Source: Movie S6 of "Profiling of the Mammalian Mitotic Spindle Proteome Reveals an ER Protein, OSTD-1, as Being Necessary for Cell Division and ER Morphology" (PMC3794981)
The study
The authors take proteins found in isolated mammalian mitotic spindles, deplete their C. elegans orthologs by feeding RNAi, and film early embryos. One gene followed up is ostd-1, the ortholog of RPN2/ribophorin II, a transmembrane endoplasmic reticulum protein of the complex that carries out N-linked glycosylation.

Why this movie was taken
It is one of several live recordings of early C. elegans embryos from mothers fed ostd-1 RNAi bacteria for 48 h; an untreated control was filmed separately. The strain (TY3558) expresses TBB-2-GFP (tubulin: microtubules and spindle) and GFP-HIS-11 (histone: chromatin). Both tags are GFP, so they appear together in one grey channel. Single panel, one embryo dissected in Shelton's Growth Media on an agar pad, spinning disk confocal. Images were taken every 10 s; 131 frames would be about 22 min if none were dropped. No clock, scale bar or labels are visible in the frames supplied; the embryo's orientation is not marked.

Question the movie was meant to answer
How do the chromatin and microtubules behave over time in an early embryo depleted of OSTD-1?

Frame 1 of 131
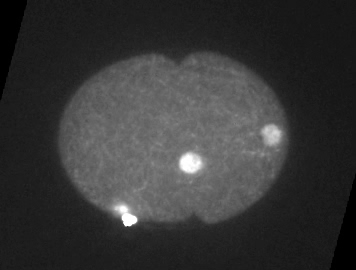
This is a one-cell *C. elegans* zygote that has finished meiosis and is bringing its two parental genomes together. GFP-histone marks chromatin and GFP-tubulin marks microtubules, with unassembled tubulin probably giving much of the cytoplasmic haze. Normally, sperm-derived centrosomes nucleate microtubules, along which dynein draws the oocyte pronucleus to the sperm pronucleus. The pair then centres and rotates, and a spindle forms, segregates the chromosomes and is pulled posteriorly, giving an unequal division. OSTD-1 works in the ER, whose membranes are continuous with the nuclear envelope and surround the spindle, and glycosylation also supports secreted and surface proteins. Its depletion could therefore affect division directly or through the embryo's general health.

The zygote is now at pseudocleavage: opposed indentations mark a transient actomyosin constriction, with no spindle between the nuclei to suggest cytokinesis. The dimmer pronucleus, against the cortex with short microtubule bundles nearby, is probably paternal, making that end posterior. The brighter one, already near mid-embryo, is probably maternal and migrating. Both are rounded, without resolved chromosomes, so mitosis has not begun. Compact, intense chromatin at the opposite side is most likely polar bodies, so meiotic extrusion apparently occurred. Nothing here yet shows a clear defect.

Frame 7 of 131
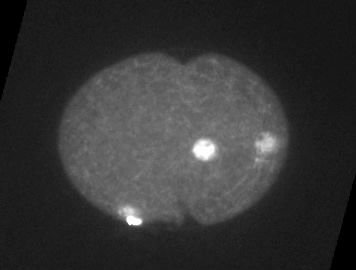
The zygote is bringing its pronuclei together, and the brighter one does most of the travelling. It barely moves for the first 20 s or so, then speeds up toward the posterior pronucleus, covering about 8% of the embryo's length over the interval. This supports its identity as the maternal pronucleus. It also suggests that microtubule-based transport, normally driven by dynein, still works despite the ostd-1 RNAi, although the force itself cannot be seen.

The paternal pronucleus shifts slightly inward from the posterior cortex. Tubulin brightens in a patch on one side of it, probably a centrosome and its young aster, and long microtubules now curve along the nearby cortex. The asters are therefore probably growing, though a change of focal plane could contribute.

Both pronuclei stay rounded. Their histone signal is mottled, consistent with early condensation but not yet distinct chromosomes. The pseudocleavage furrow persists and deepens on the polar-body side, so cortical actomyosin is still contracting.

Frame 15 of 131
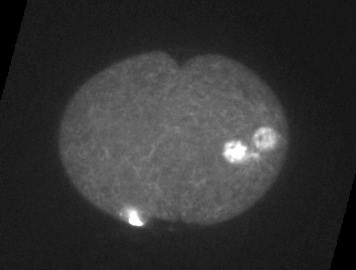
The two pronuclei have come almost into contact near the posterior cortex. The maternal pronucleus covers about another 14% of the embryo's length, fairly steadily, then stalls in the last 10 s or so beside its partner, while the paternal one stays near the cortex. A bright tubulin focus now sits between them, touching the maternal pronucleus and sending fibres toward the posterior cortex. It is probably a centrosome, placed as expected if dynein on the maternal envelope had walked toward it. Capture and transport therefore seem intact despite ostd-1 RNAi. A second centrosome is not evident and may be out of focus.

Histone signal in both pronuclei is now clumpy, with dark gaps, supporting continued condensation. The paternal pronucleus also looks brighter and fuller, though focus may contribute.

The polar-body-side furrow has largely relaxed while the opposite one remains deep, so pseudocleavage is regressing unevenly. Normally it fades around pronuclear meeting.

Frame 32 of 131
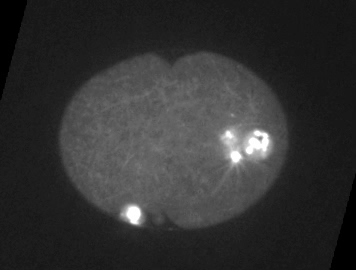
The zygote is moving deeper into prophase: both pronuclei condense their chromatin and a centrosome matures beside them. Mottled histone signal resolves into separate bright clumps, clearest in the paternal pronucleus, where a rounded halo suggests the envelope has not yet dispersed. The maternal signal fades, probably partly through focus.

From about frame 23, the centrosome near the pronuclear junction grows brighter and its aster longer, consistent with recruiting material that nucleates microtubules. It shifts anteriorly by about 8% of embryo length, but the pronuclei move little. Fibres on the opposite side hint at an out-of-focus second aster.

Normally the joined pronuclei centre and rotate before envelope breakdown. Here they remain posterior and somewhat separate despite advanced condensation, so centration may be delayed, though only the control can show this.

Pseudocleavage has not simply regressed as I suggested. The furrow opposite the polar bodies persists. The polar-body-side notch deepens again, but as it does so it moves anteriorly by more than 10% of embryo length until it is a pocket beside the polar bodies. Cortical contraction therefore continues, although local retraction of the cortex around the polar bodies could account for that side.

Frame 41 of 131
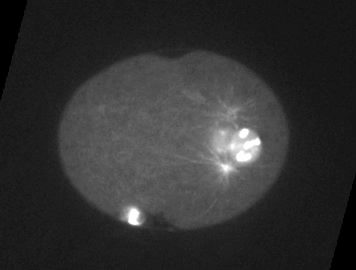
The zygote now has its pronuclei pressed together between two asters, the arrangement from which a spindle can form. A second aster comes into view by frame 39 on the far side of the junction, supporting the earlier hint. It probably moved into focus rather than forming then, since the first aster dims as it appears and brightens again by frame 41.

The paternal pronucleus moves inward by about 5% of embryo length, mostly after frame 35, while the maternal one shifts less, closing the gap. Long astral microtubules now reach anteriorly, so dynein pulling along them probably helps start centration. The pair remains posterior, with its centrosome axis still across the embryo, so rotation has not occurred.

Paternal chromatin compacts into thick, rod-like chromosomes within a sharply bounded, hazy nucleus, suggesting that its envelope still holds despite OSTD-1 depletion. Maternal chromatin is less clear, probably out of focus. The furrow opposite the polar bodies steadily flattens as cortical contraction relaxes, while the polar-body-side indentation lingers.

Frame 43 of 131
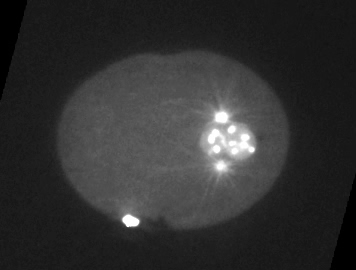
The zygote is in late prophase, with both parental chromosome sets condensed and flanked by two strong centrosomes, but no spindle yet. Maternal chromosomes now appear as discrete compact bodies like the paternal ones, supporting the view that their earlier faintness was largely focus and that OSTD-1 depletion has not blocked condensation in either set.

Both centrosomes end up as compact, intense tubulin foci with radiating asters, consistent with mitotic recruitment of nucleating material. Their brightness alternates before both become bright, however, so focus exaggerates the rise.

The centrosomes and joined pronuclei edge anteriorly by only a few percent of embryo length, so centration continues slowly. The centrosome axis remains transverse, without clear rotation.

The chromosomes are still scattered within sharply outlined haze, and no microtubules are resolved among them, so the envelopes have probably not fully opened. This haze could include soluble histone or entering tubulin, leaving early permeabilization possible. The furrow opposite the polar bodies has almost disappeared as cortical contraction relaxes.

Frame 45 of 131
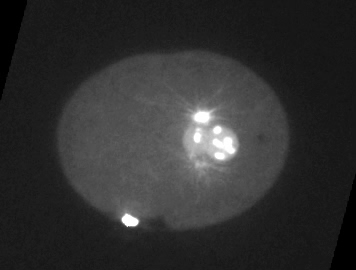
The zygote is now centring its pronuclei quickly. The joined pair travels about 7% of embryo length anteriorly in roughly 20 s, far faster than the slow creep before, so the delayed centration I suspected is not a failure to centre. The aster away from the polar bodies moves first, and the nuclei do most of their travel in the second 10 s. This order fits centrosomes being pulled along their long anterior microtubules, probably by dynein, with the attached nuclei following. That machinery still works despite OSTD-1 depletion.

The centrosome axis tilts briefly, then returns to transverse, so lasting rotation is not yet visible. The polar-body-side centrosome blurs into a faint aster, probably tilting out of the focal plane rather than disassembling.

Fewer chromosomes appear in the maternal pronucleus, again probably because of focus; those visible stay compact and unaligned. The two hazes remain separately outlined with no spindle fibres inside, so the envelopes still appear to act as barriers.

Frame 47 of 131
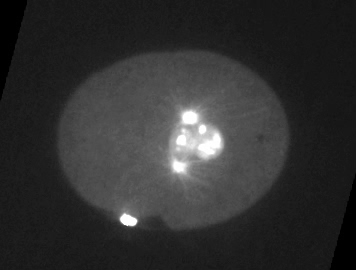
The zygote keeps drawing its joined pronuclei toward the centre, and its centrosome axis may be starting to turn. The pair moves anteriorly by about another 6% of embryo length, slightly faster in the second 10 s, but still lies posterior of mid-embryo. The polar-body-side centrosome sharpens into a compact focus, supporting the view that it had left the focal plane rather than disassembled. It ends ahead of its partner, tilting the axis by roughly 10–15°, as expected if dynein pulls it more strongly anteriorly. Its return to focus could exaggerate that shift, and an earlier tilt reversed, so this is not yet established rotation.

Paternal chromosomes draw closer or overlap in projection without forming a metaphase plate. Haze brightens between the two chromosome sets, perhaps because tubulin is beginning to enter as the envelopes become permeable, or because of focus. The outer nuclear outlines persist, and no spindle fibres are resolved among the chromosomes, so full breakdown is not evident.

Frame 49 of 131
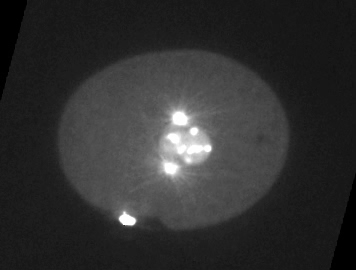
The zygote is still centring its joined pronuclei, while its chromosomes may be starting to organise between the centrosomes. The pair moves anteriorly by about another 5% of embryo length at a fairly even pace and is now just posterior of mid-embryo, so the pulling machinery remains effective despite OSTD-1 depletion. The centrosome axis keeps its slight tilt of roughly 10° without advancing, so rotation is lagging behind centration. The polar-body-side aster dims and recovers within 20 s, again most simply a change in focus.

Several chromosomes, mostly in the paternal pronucleus, now form a row across the centrosome axis. Microtubules might be beginning to gather them, but others remain scattered and no spindle fibres are resolved, so chance overlap is equally possible. Haze fills the region between the two sets more evenly, consistent with tubulin entering through increasingly permeable envelopes. The paternal outline remains sharp, however, so full breakdown is still not shown.

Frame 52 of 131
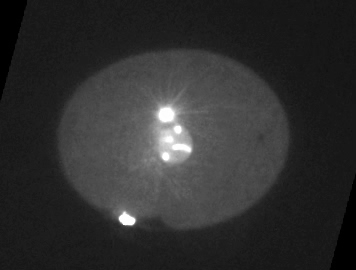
The zygote has brought its joined pronuclei roughly to mid-embryo, so OSTD-1 depletion has not prevented centration. The visible centrosome moves anteriorly by about 6% of embryo length, covering less distance in each 10 s. Such slowing is expected if pulling depends on microtubule length and anterior and posterior forces are coming into balance.

The polar-body-side centrosome fades to a diffuse aster and stays faint for about 20 s. Its fibres still radiate from the same region, so it has probably tilted out of the focal plane, taking much of the maternal pronucleus with it. The complex may therefore be turning in depth, but its axis stays transverse in projection, so alignment with the long axis is not shown.

The chromosome row I noted earlier now looks like chance overlap: it breaks up, leaving a rod that changes angle near the paternal envelope while other chromosomes remain scattered. The sharp paternal outline and absence of internal spindle fibres argue that its envelope still holds.

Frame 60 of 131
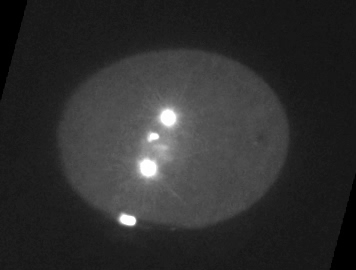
The zygote is now probably opening its nuclear envelopes while its centrosome axis is still nearly transverse. The haze inside the paternal envelope thins gradually, from about 1.8 to 1.6 times the cytoplasmic signal by frame 56, but its rim stays fairly crisp until frame 57. At frame 58 both centrosomes are sharp and yet the rim has broken into a shallow gradient that spills into the surrounding cytoplasm, so focus is an unlikely cause. This fits soluble GFP-histone leaking out as the nucleus loses its barrier, so that haze was probably mostly histone rather than entering tubulin, as I had suggested.

Both centrosomes blur at frame 57, then return as intense foci. The polar-body-side one now leads anteriorly, tilting the axis about 20° from transverse, and the complex lies slightly anterior of mid-embryo. Normally rotation is largely complete by envelope breakdown. In the untreated control the axis is already about 25° or less from the long axis once chromosomes lie free between the poles, so rotation is delayed here.

The few chromosomes in focus remain unaligned, and only faint haze lies between the poles, so a bipolar spindle is not yet evident. The pocket beside the polar bodies flattens as the cortex relaxes.

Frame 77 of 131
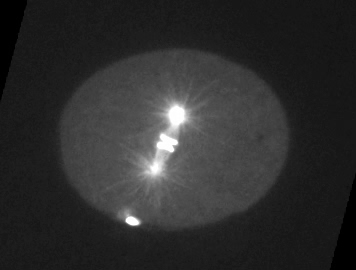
The zygote has built a working bipolar spindle, aligned its chromosomes and just begun anaphase, but the spindle still lies across the embryo. At frame 63 the chromosomes form two compact groups, probably the parental sets. These merge into a bent mass, which flattens into one metaphase plate by frame 71 as fibres become clearer between it and both poles. Between frames 74 and 77 the plate splits into two parallel bars, most likely sister chromatids separating after cohesin cleavage. OSTD-1 depletion has therefore not blocked attachment, congression or anaphase entry, and no lagging chromatin is visible in this plane.

The axis wavers between about 10° and 20° from transverse without turning progressively, so the tilt I considered possible rotation has not led to alignment. Normally the spindle is near the long axis by anaphase, making positioning the likely defect, perhaps through altered polarity or cortical pulling. Asters look extensive, arguing against a gross loss of microtubules; the poles' changing brightness is probably mostly focus.

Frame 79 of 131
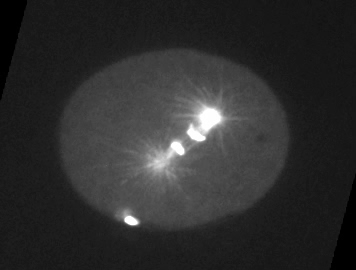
The zygote is pulling its sister chromatids apart while the spindle finally swings toward the long axis. The axis turns from about 20° off transverse to 30°, then nearly 50°, accelerating in the second 10 s. The pole away from the polar bodies does most of this, moving posteriorly by about 14% of embryo length, while its partner hardly shifts. In normal zygotes, dynein held at the cortex by GPR-1/2 and LIN-5 pulls harder from the posterior in anaphase, and a similar force probably acts here. My positioning-defect reading therefore needs softening: alignment is late, but not absent.

The chromatid gap nearly triples, while the poles separate by only about 15–20%. Elongation accounts for much of the separation, with the rest probably from chromatids nearing the poles, although tilt in depth affects both. Faint midzone fibres span the gap, with no chromatin bridge visible. The anterior aster looks diffuse, probably defocused, and no cleavage furrow is evident.

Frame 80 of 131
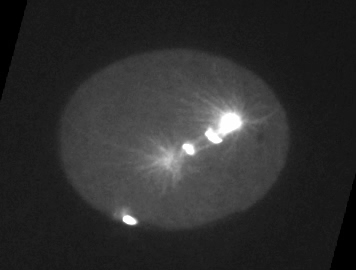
The zygote is shifting its anaphase spindle posteriorly while still turning it toward the long axis. The posterior pole travels about 9% of embryo length in 10 s, its anterior partner only about 4% in the same general direction. The axis therefore swings from nearly 50° to about 60° off transverse, and the spindle's midpoint moves clearly posterior of mid-embryo. Such a posterior bias argues that asymmetric cortical pulling, and the polarity that normally directs it, survive at least partly despite OSTD-1 depletion. A long microtubule now curves from the posterior pole to the nearby cortex, where dynein could act on it, though the force itself is not visible.

The chromatid gap widens by about a fifth, matched roughly by pole separation, while each set stays about equally far from its pole. Spindle elongation (anaphase B) now probably dominates segregation. Midzone fibres still link the sets, with no chromatin bridge visible, and no cleavage furrow has formed.

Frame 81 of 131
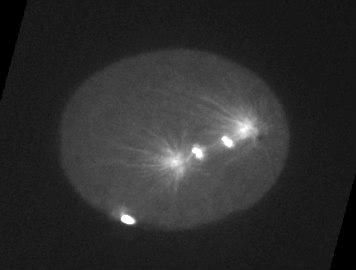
The zygote keeps pulling its anaphase spindle toward the posterior and stretching it, while the swing toward the long axis slows. The posterior pole advances about 7% of embryo length and the anterior pole follows by about 3%, so the spindle's midpoint now lies about 15% of embryo length posterior of mid-embryo. The anterior pole is probably being towed through the spindle midzone by stronger posterior cortical pulling. The axis turns only about another 5°, to roughly 65° off transverse.

The poles separate by about 10% and the chromatid sets by slightly more in proportion, without either set nearing its pole, which supports elongation (anaphase B) as the driver. Only a thin midzone strand is now clear between the sets, with no obvious chromatin bridge or cleavage furrow. The posterior centrosome becomes diffuse as the anterior one sharpens. This is probably spindle tilt through focus, although cortical forces also normally flatten and fragment the posterior centrosome late in anaphase.

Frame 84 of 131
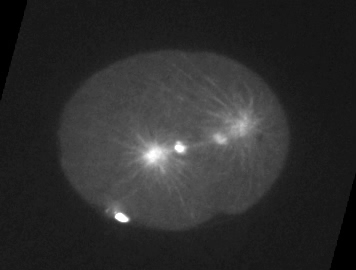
The zygote is beginning cytokinesis while its anaphase spindle keeps elongating. A notch on the polar-body side, posterior of mid-embryo, becomes distinct at frame 83 and deepens by frame 84, when a shallow dip appears opposite. A line joining them crosses between the chromatid sets, roughly perpendicular to the spindle. Known signals from the midzone and asters, which activate RhoA and actomyosin, probably position this furrow, so the late-aligned spindle can still specify a plane that would divide the cell unequally.

The direction of pole movement has changed: the anterior pole moves anteriorly by about 9% of embryo length while the posterior one nearly holds its place. Anterior cortical pulling or midzone pushing could explain this. The chromatid gap widens by about 30% with pole-to-chromatid distances almost constant, so anaphase B still drives segregation, and the axis reaches about 70° off transverse. A thin midzone strand persists. Posterior chromatin dims and partly recovers, probably through focus; its aster stays broad, so centrosome flattening remains possible.

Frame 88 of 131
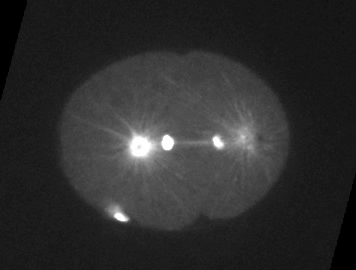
The zygote is completing spindle alignment, and its cleavage furrow is adjusting to match. Over about 40 s the axis swings from roughly 70° to 85° off transverse, nearly along the embryo. The anterior pole moves anteriorly by about 6% of embryo length, while the posterior pole mostly swings sideways, suggesting cortical forces are becoming laterally balanced.

The polar-body-side notch shifts anteriorly by about 7% and sharpens, while the opposite one becomes distinct without shifting. The line joining them now bisects the midzone, slightly posterior of mid-embryo. This fits known spindle signalling through RhoA that continually repositions the contractile zone, so late alignment can still give an unequal division.

The chromatid sets separate by another 20%, still mainly through anaphase B, and midzone microtubules bundle more clearly. The anterior centrosome becomes a bright ring with a dark core, probably tubulin around expanding pericentriolar material. The posterior one stays broad and patchy even as its neighbouring chromatin sharpens, favouring force-driven flattening over defocus.

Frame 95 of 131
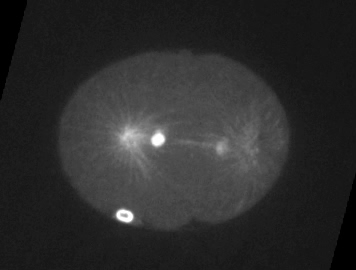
The zygote is entering telophase, and its cleavage furrow makes little visible headway at the surface. Over roughly 70 s the polar-body-side notch fluctuates around 5–6% of embryo width and ends about 3% of embryo length further anterior, while the opposite side shows only a shallow dip with small cortical bumps. In the untreated control, notches reach about 12% of embryo width at this point, roughly 3 min after anaphase onset. Constriction may therefore be slow or weak here, possibly through impaired ER function. Surface shape is a poor guide to a thin fold, however: in another ostd-1 RNAi embryo carrying a membrane marker, a one-sided sheet advances deep into the cytoplasm behind a barely notched surface. Ingression therefore cannot be excluded.

The spindle keeps elongating: the chromatid gap widens by about 20%, while the anterior set stays near its pole. The axis rocks slightly past the long axis, so cortical pulling continues. The bright anterior centrosome ring disperses into a broad, dim aster, consistent with mitotic pericentriolar material coming apart, although defocus may contribute. Anterior chromatin rounds, posterior chromatin dims and blurs, and a fainter midzone strand still joins them.

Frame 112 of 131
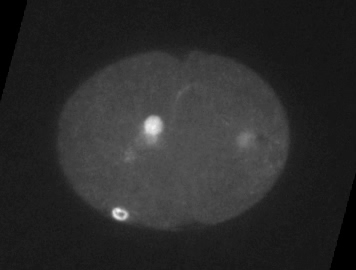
The zygote is leaving mitosis: its nuclei re-form, its spindle comes apart, and its furrow is probably cutting in mainly from the polar-body side. The midzone strand bows away from the polar bodies, then fades to an arc near the opposite cortex, about 30% of embryo width off its original line. Below the arc lies a wedge free of astral fibres, broad toward the polar-body notch. In the untreated control the strand instead stays on the line between the nuclei and narrows there. A thin, closed membrane fold advancing from the notch best explains the sweep, and a one-sided sheet is seen in another ostd-1 RNAi embryo with a membrane marker. One-sided furrowing is also normal in zygotes [PMC12013513], so this is not itself a defect. Buckling remains possible, and completion cannot be seen because membrane is unlabelled.

The anterior centrosome reappears as a ring, widens, stretches and breaks into fragments, while astral microtubules shrink. Cortical pulling on weakening pericentriolar material probably causes this; frame 95's apparent dispersal was partly focus.

Anterior chromatin swells as it decondenses. Two bodies lie side by side in frames 108–109, then one sharpens while the other blurs, so they probably sit at different depths rather than being one nucleus that divides. In other embryos with faulty envelope breakdown, parental sets are enclosed separately as paired nuclei [PMC7544505], and the same may be happening here. The dimmer posterior nucleus moves another 10% of embryo length posteriorly.

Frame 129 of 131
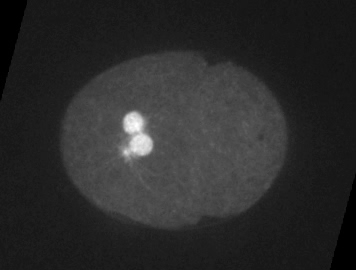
The zygote has returned to interphase with two round, similar-sized nuclei side by side in its anterior half, but whether the cell has divided cannot be read. The second nucleus lies where the blurred body was at frame 112 and both are sharp from frame 120. It was already there while the posterior nucleus was still visible elsewhere. It is therefore probably a separately enclosed parental set, not returning posterior chromatin, suggesting that the two genomes did not merge in one envelope. The posterior nucleus blurs away by frame 118, and the polar body vanishes soon after, pointing to a focus shift.

The fragmented anterior centrosome gives way to a compact focus by frame 115. By frame 121 it touches the second nucleus and sends out long microtubules, as an interphase aster normally does. It later looks irregular, perhaps as duplicated centrosomes begin separating.

The arc is gone, but both surface notches persist, and the one opposite the polar bodies is somewhat deeper in this plane. A faint, straight tubulin line runs across much of the embryo close to the plane between them, clearest at frames 126–127. It could be microtubules lining a cell boundary, or merely passing through. In the untreated control this marker shows no clear line between the two daughter cells late in the movie, so the lack of a distinct membrane almost 9 min after anaphase began does not show that cytokinesis failed. The one-sided ingression I proposed remains plausible.

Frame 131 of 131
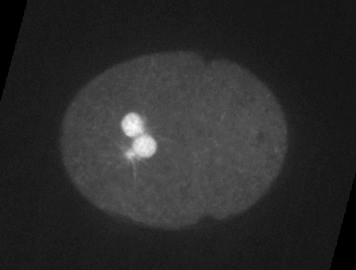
The zygote stays in interphase with its anterior nuclei paired and unfused, each probably swelling slightly as import continues through an intact envelope. Their histone signal is evenly mottled, with no condensed chromosomes, so the next mitosis has not visibly begun.

Microtubules around them turn over quickly: the long curved fibre from the centrosome gives way to a pair, then to a straighter one within 20 s, as expected from dynamic growth and shrinkage. Short fibres also become visible on the opposite side of the nuclei, beside their junction, where tubulin haze was already present. A second, out-of-focus centrosome may lie there, which would mean the duplicated pair has already separated around the nuclei; fibres passing behind them would look similar.

Both surface notches keep roughly the same depth, so the cortex is neither constricting further nor visibly relaxing. No membrane is resolved between them, but this marker cannot be relied on to show one. The movie therefore ends with chromosome segregation largely successful after OSTD-1 depletion and the outcome of cytokinesis open, without showing other planes or the posterior nucleus.

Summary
The zygote joins its parental genomes, and centrosome-nucleated microtubules, probably pulled by cortical dynein, then position and elongate the spindle that divides them. Times assume no dropped frames. The pronuclei nearly meet by 2 min 20 s (frame 15), and the chromosomes are condensed between two asters by 7 min (frame 43). The pair reaches mid-embryo by about 8.5 min, and the envelopes probably open at about 9.5 min (frames 57–60). A metaphase plate forms by 11 min 40 s while the spindle is still transverse, and the chromatids separate at about 12 min 40 s (frame 77). The spindle swings to the long axis during anaphase, nearly aligning by 14.5 min. Opposed furrow notches appear from about 13 min 40 s and stay shallow at the surface. The midzone is swept toward the cortex opposite the polar bodies between about 16 and 18.5 min, probably by a one-sided fold. The asters shrink and nuclei re-form by 18.5 min. Two nuclei lie side by side anteriorly from about 18 min (frame 108), are both sharp from frame 120, and stay unfused to the end (21 min 40 s).

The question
Partly answered. With OSTD-1 depleted, chromatin still condenses (frames 32–43), congresses to a plate (frame 71) and segregates without visible bridges or lagging (frames 77–84). Microtubules still build asters, a bipolar spindle and a midzone, and anaphase B drives most of the segregation. Three features differ from the untreated control. The spindle is still 10–20° from transverse at metaphase, whereas the control's lies about 10° from the long axis. The anterior chromatin forms paired nuclei (frames 108–131), where the control forms one. The midzone bows far off the spindle line (frames 97–112) and surface notches are about half as deep as the control's 3 min after anaphase onset. Whether cytokinesis fails is unresolved: membrane is unlabelled, the posterior nucleus leaves view by frame 118, and the dividing control also ends with shallow notches and no clear boundary. One embryo cannot tie these features to OSTD-1, although related ones recur in the other ostd-1 RNAi movies.

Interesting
First, the spindle aligns only in anaphase. A rounded shape lacking a long-axis cue is a poor explanation: this embryo is about 1.3 times longer than wide, as is the control, which aligns by metaphase. A longer ostd-1 RNAi embryo (about 1.5) still has an oblique spindle at metaphase and aligns late. Altered cortical pulling or ER mechanics are better guesses. Image PAR-2, GPR-1/2 and an ER marker while measuring spindle angle.

Second, the anterior chromatin becomes two nuclei. The parental sets may be enclosed separately because ER-derived envelopes between them fail to open, as when lamina disassembly is blocked [PMC7544505]. Paired nuclei also appear anteriorly in one and posteriorly in another ostd-1 RNAi embryo. I am moderately confident, as focus hides their origin. Tag paternal histone differently and image lamin or an ER marker in depth.

Third, the furrow probably cuts in from one side. Normal zygotes also furrow unilaterally [PMC12013513], but in an ostd-1 RNAi embryo with a membrane marker such a sheet nearly crosses the cell and then retracts, so the weak step may be completing or keeping the partition rather than starting it. Confidence is low for this embryo. Film a membrane marker with myosin (NMY-2) through the whole depth, and test rescue with RNAi-resistant ostd-1.

